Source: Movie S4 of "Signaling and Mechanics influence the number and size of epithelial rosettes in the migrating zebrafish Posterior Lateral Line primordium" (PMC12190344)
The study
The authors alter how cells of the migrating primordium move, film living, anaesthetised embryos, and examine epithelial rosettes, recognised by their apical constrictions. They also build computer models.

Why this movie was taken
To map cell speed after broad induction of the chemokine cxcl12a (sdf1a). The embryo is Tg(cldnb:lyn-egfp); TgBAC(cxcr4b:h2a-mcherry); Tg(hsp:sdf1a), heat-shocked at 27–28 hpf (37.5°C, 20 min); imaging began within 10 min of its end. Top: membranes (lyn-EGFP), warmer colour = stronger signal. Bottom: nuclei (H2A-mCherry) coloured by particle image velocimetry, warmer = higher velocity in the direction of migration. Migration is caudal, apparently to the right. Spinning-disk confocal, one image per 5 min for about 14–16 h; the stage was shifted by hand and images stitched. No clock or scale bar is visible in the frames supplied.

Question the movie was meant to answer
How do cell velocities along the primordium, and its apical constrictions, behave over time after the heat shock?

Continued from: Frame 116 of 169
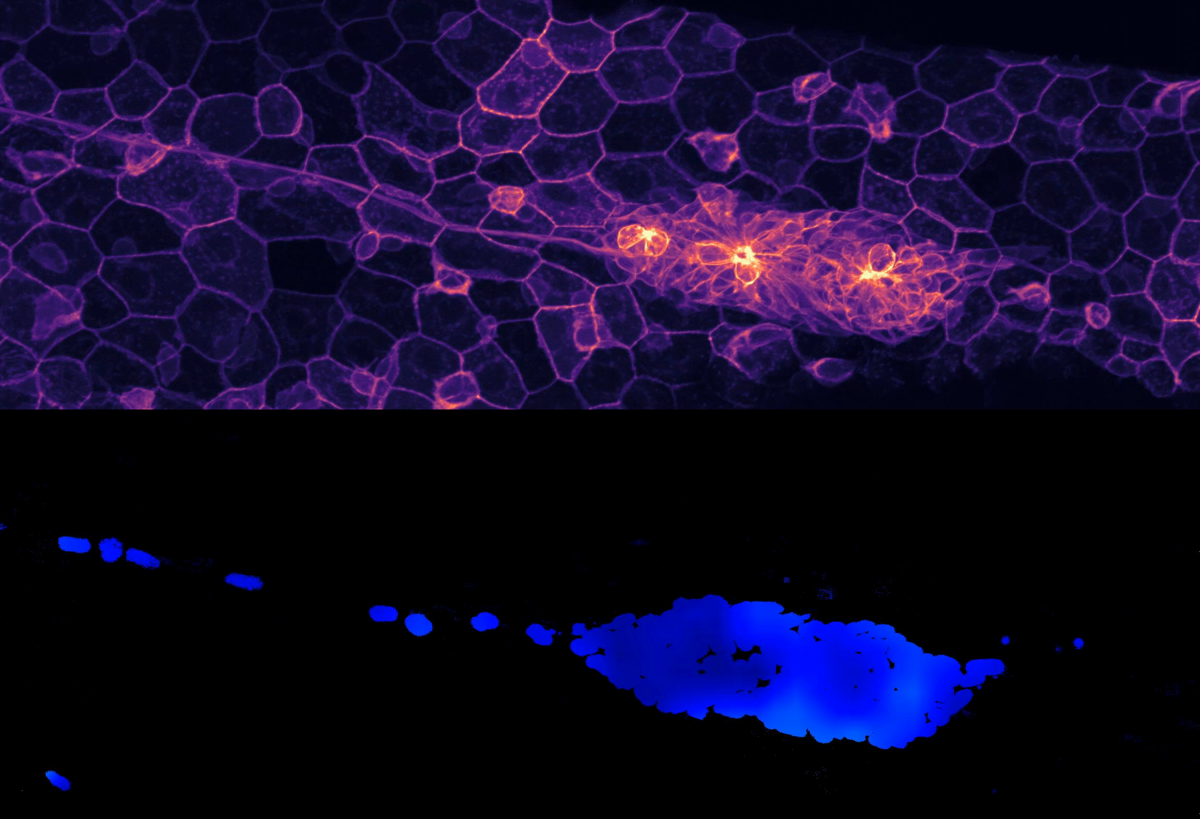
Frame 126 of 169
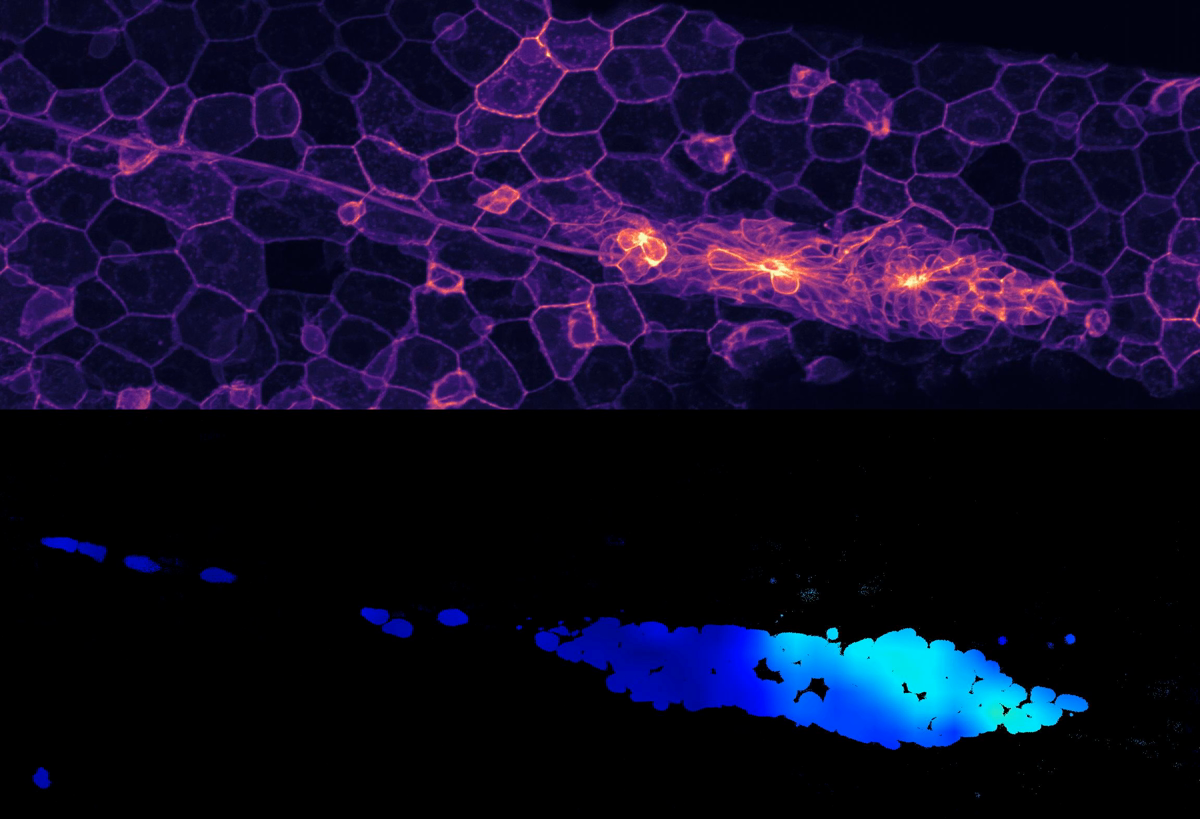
The primordium's recovery has become faster and more coordinated at the front, but the rear has not joined in. Its tip barely advances for 15 minutes, then moves caudally by about a fifth of the cluster's length in 35. Speed rises first ventrally, spreads dorsally, dips at the tip, then reaches its strongest level of this recovery across most of the leading half. This supports a re-forming Cxcl12a gradient, sensed first by the leaders. The dorsal tip is replaced by one more in line with the interneuromast file, so the earlier dorsal position was probably a passing probe rather than realignment.

The central and leading rosettes both advance while the trailing one stays put, widening the gap behind the central focus by about a third. The central focus lies where fast and nearly still cells meet and is drawn out along the axis, consistent with tension. Lagging may precede deposition, but the cells remain connected; the nucleus thought to be separating is again contiguous with the stretched rear. A cell beside the stationary trailing focus divides meanwhile, without disrupting that rosette.

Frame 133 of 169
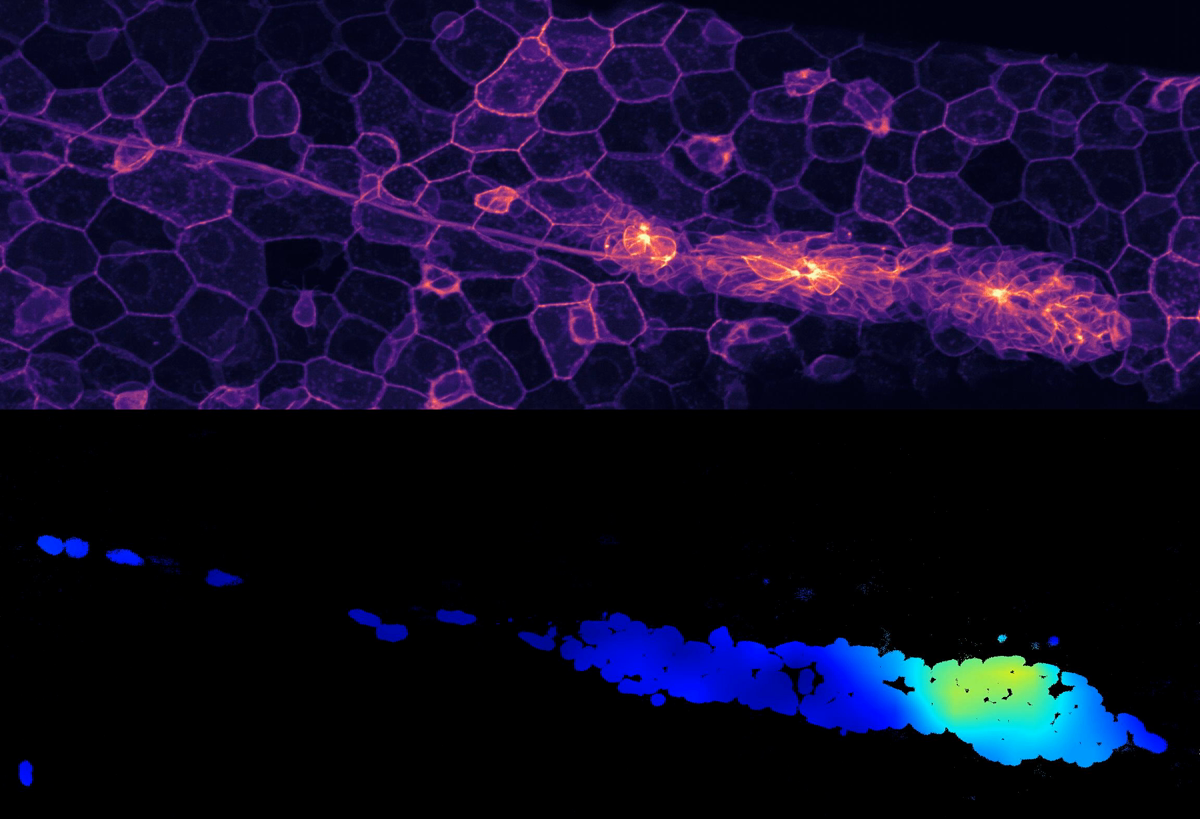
The primordium's recovery is still gaining speed, but it is concentrated in the leading third, so the cluster is being drawn out rather than moving as one. Over 35 minutes the leading rosette moves caudally by about 15% of the cluster's length, the central one less than half as far, and the trailing one hardly at all. The fastest zone builds around the leading rosette and is strongest in the last quarter of an hour, when that rosette travels about as fast as the leading cells did in the first 20 minutes of the movie. The central rosette still creeps after it at under half that pace. The boundary between fast and slow cells has thus shifted forward. This fits a re-forming Cxcl12a gradient read best by front cells, with followers pulled along through cell contacts, though neither is measured here.

All three apical foci survive, and the leading one stays compact despite moving fastest, so resumed migration does not disrupt it. Membranes narrow between the trailing and central rosettes, as expected before deposition. Nuclei still bridge them, so no neuromast is yet free; only a tail nucleus has detached again.

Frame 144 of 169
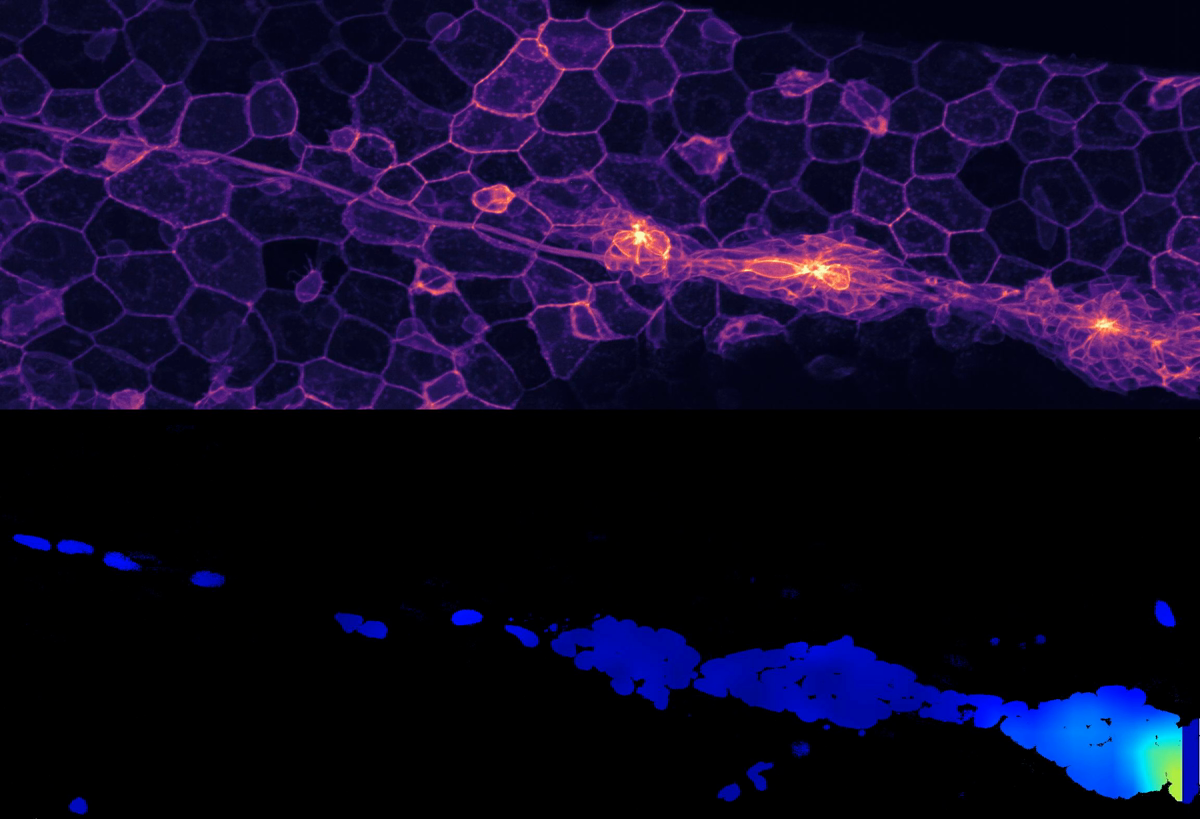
The primordium is splitting into a migrating front and two stationary proneuromasts, as normally happens when rosettes are deposited. Over 55 minutes the leading rosette moves caudally by nearly a fifth of the cluster's former length, while the central and trailing rosettes barely move. Nuclei between the leading and central rosettes thin to a narrow bridge, probably future interneuromast cells drawn out by tension. Behind the central rosette, nuclei now almost part, although membranes still join it to the trailing one.

Leading cells maintain moderate speed, but the earlier peak fades, so the recovery has levelled off rather than kept accelerating. The last fast patch lies where the tip leaves the field, so it is weak evidence of a new surge. Sustained movement supports restored guidance at the front, though Cxcl12a is not shown.

All three apical foci persist, and a smaller one travels just ahead of the leading rosette during the last 25 minutes. It may be a new apical constriction, meaning that the front is resuming rosette formation as well as migration.

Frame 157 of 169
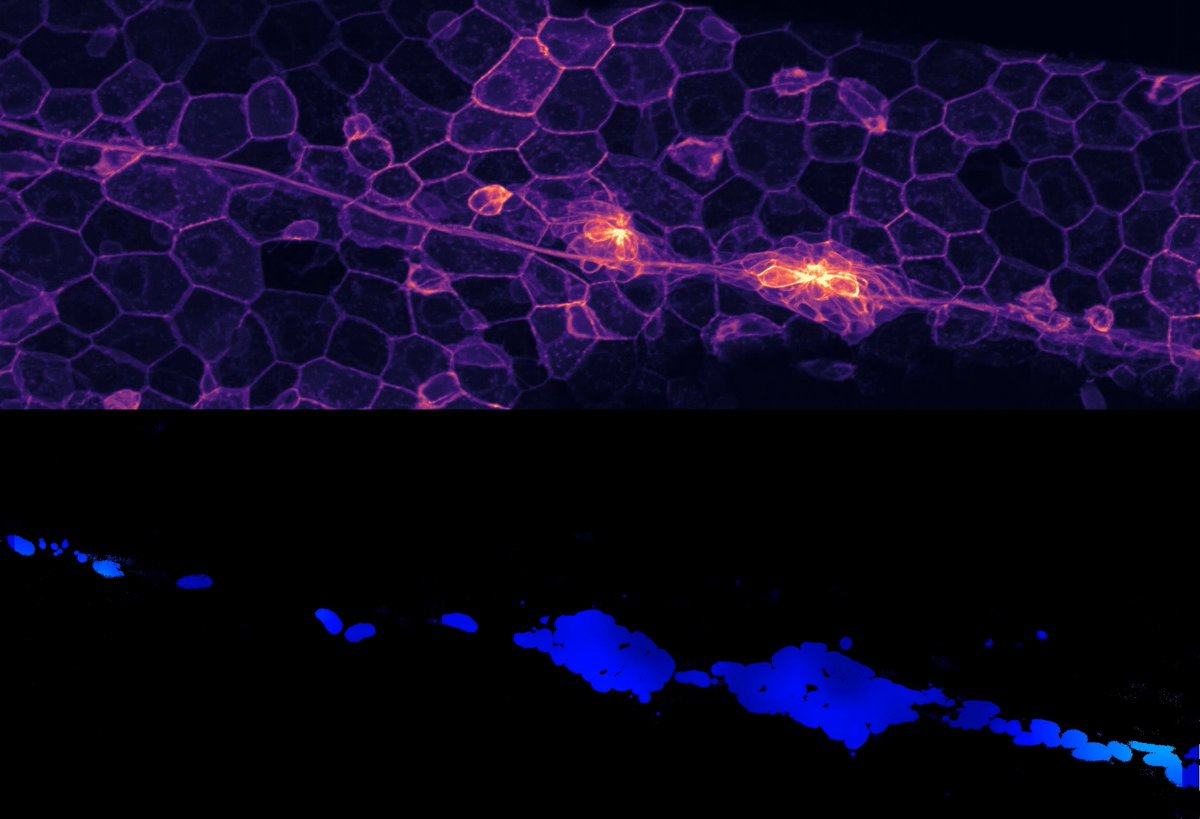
The primordium's leading part has left its two rear rosettes behind, completing the handover from stalled cluster to migrating primordium and deposited proneuromasts. Its rosette advances steadily for about 35 minutes, then exits the field by roughly 45 minutes. Behind it, the bulky cluster draws out into a chain of nuclei, probably future interneuromast cells. The surge I doubted was real at least in part: fast velocity spreads through the front cluster, though nearby stationary nuclei also briefly read faster. The later slow readings come from the trailing chain, not from slowing leaders, which can no longer be followed.

The two proneuromasts are now joined by little more than one nucleus and a thin membrane strand. The central one holds its place against the skin, while the trailing one drifts slightly rostrally with neighbouring interneuromast nuclei, perhaps recoiling as tension is released. Both keep a compact apical focus with radiating membranes, so their rosettes survive the stall, recovery and separation. Sustained directed movement is consistent with restored Cxcl12a guidance, which remains unmeasured here.

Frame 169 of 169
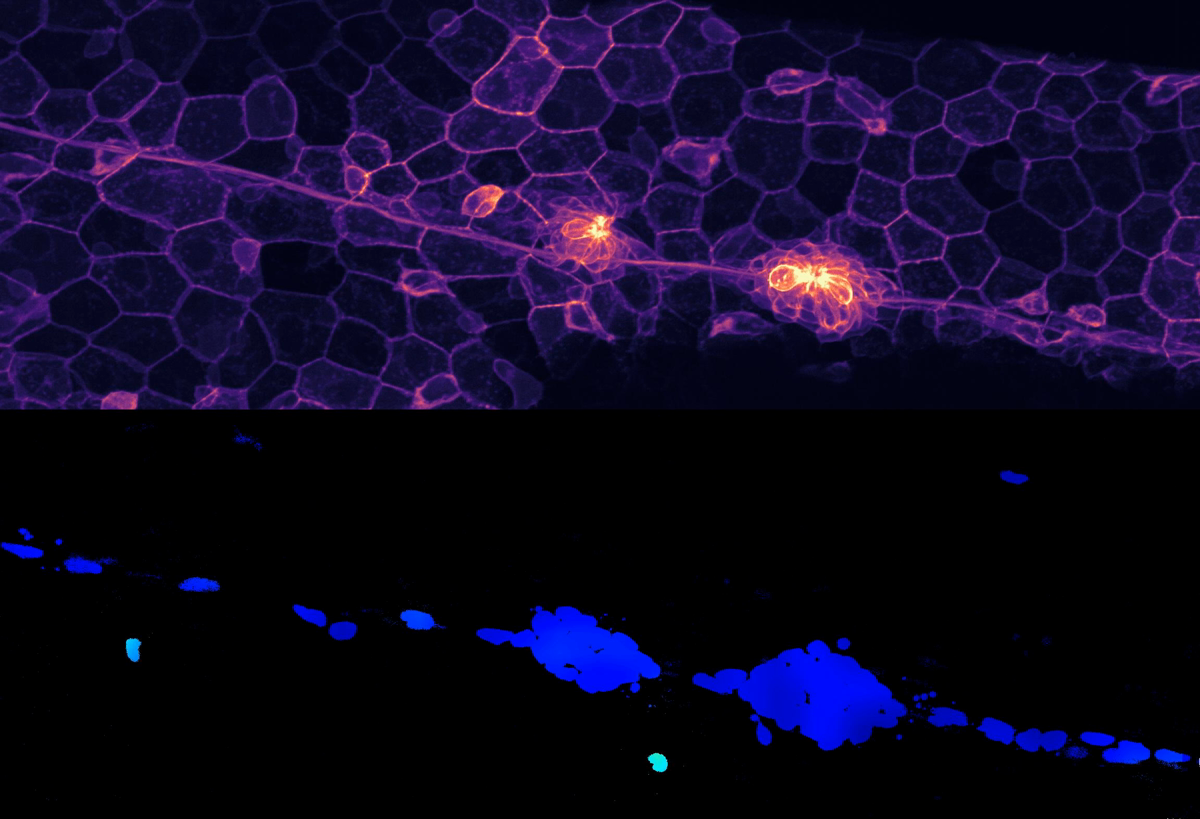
The two deposited proneuromasts are settling into separate organs. Over this hour the central one pulls in its tapered caudal end and rounds up against an almost fixed apical focus, as expected once the departing primordium no longer stretches it. Nuclei that bridged the pair end beside the central cluster, leaving a gap, although a thin membrane strand, perhaps interneuromast processes or axons, still spans it. Ahead, nuclei in the trailing chain slow and space out.

The trailing proneuromast keeps drifting slightly rostrally, as do several nearby interneuromast nuclei at different rates. Such slow, uneven movement makes quick recoil alone less likely; the interneuromast cells may be migrating or pulling. Isolated nuclei come and go independently, probably leukocytes.

Both foci stay compact with radiating membranes. Rounded cells on either side of the central one keep their place for the whole hour, longer than a division takes here, which favours hair-cell precursors. Rosettes thus outlasted an hours-long slowdown, though linking that to flooded then restored Cxcl12a guidance needs heat-shocked controls.

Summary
In normal embryos, the posterior lateral line primordium migrates by sensing Cxcl12a through Cxcr4b, while Ackr3b at its rear removes ligand and creates a gradient. Fgf signalling organises followers into rosettes, later deposited as neuromasts. Here, the leaders slowed to near stillness within about 25 minutes, with followers settling to a slow pace shortly afterwards and still closing in, so the cluster shortened and broadened. By 2 h 45 min its front was nearly stalled. Until about 7 h 40 min it crept caudally, changing shape without a lasting shared heading. The trailing focus persisted, the central one merged with two smaller foci ahead of it during the first 80 minutes, and a new leading focus condensed during the stall. Cells kept dividing throughout.

Movement recovered from the front at about 8–9 h and by 11 h had strengthened to about the leaders' starting speed, drawing the cluster out. By 13 h the front had left the field, with two proneuromasts and a chain of nuclei behind it. At 14 h both proneuromasts kept compact foci. Flooding and later rebuilding of the Cxcl12a gradient probably explains this sequence, but neither ligand nor receptor activity is shown.

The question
The movie answers this partly. Its description of behaviour is clear: caudal velocity falls within about an hour, reaching its floor first at the front (frames 1–13), stays low and patchy for hours (34–93), then recovers from the front (106–144). At frame 133 leading cells are fast while the rear is nearly still. Apical constrictions persist throughout but are rearranged: neighbouring foci coalesce into the central one by about frame 17, three foci are present from 34, and two remain in deposited proneuromasts at 169, the third having left with the front. Sustained fast migration is therefore not needed to maintain, merge or form these foci.

The embryo is the one in Movie S2, labelled as heat-shocked Tg(hsp:sdf1a). In the study's wildtype control (Movie S3), the primordium stays elongated and keeps advancing for its 3 h 20 min, with the front generally as fast as the rear or faster. The cause is less certain, because this is one embryo, that control is not described as heat-shocked, and there is no Cxcl12a readout. Absolute speeds cannot be read without scales.

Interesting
1. Leaders reach near-stillness first and recover first, with followers lagging both times. Leaders may read Cxcl12a while followers are partly pulled through cell contacts. The order is fairly sure, although both ends begin slowing almost together; the mechanism is only a guess. Imaging a Cxcr4b signalling sensor, or laser-cutting the cluster during slowing and recovery, could test it.

2. Rosettes merge when the front stops, and deposition resumes only as the front pulls away, leaving two rosettes together as separate proneuromasts. Leader speed may thus set rosette spacing and size, and separation may need traction as well as rosette maturity. I am sure of the merger and moderately sure of the association, but elapsed time is confounded with movement. Ablating leaders early, or during recovery, or varying stall length, would separate these, with rosette size and neuromast spacing as readouts.

3. Rounded cells sit against the trailing focus from about 5–6 h and beside the central one by about 7 h 40 min. Paired cells hold their shape far longer than the roughly 20-minute divisions seen elsewhere in the cluster, so they are more likely hair-cell precursors, meaning that maturation continues during slow migration. Their identity is unproven. An *atoh1a* reporter with phospho-histone H3 staining, against stage-matched heat-shocked siblings, would test it.

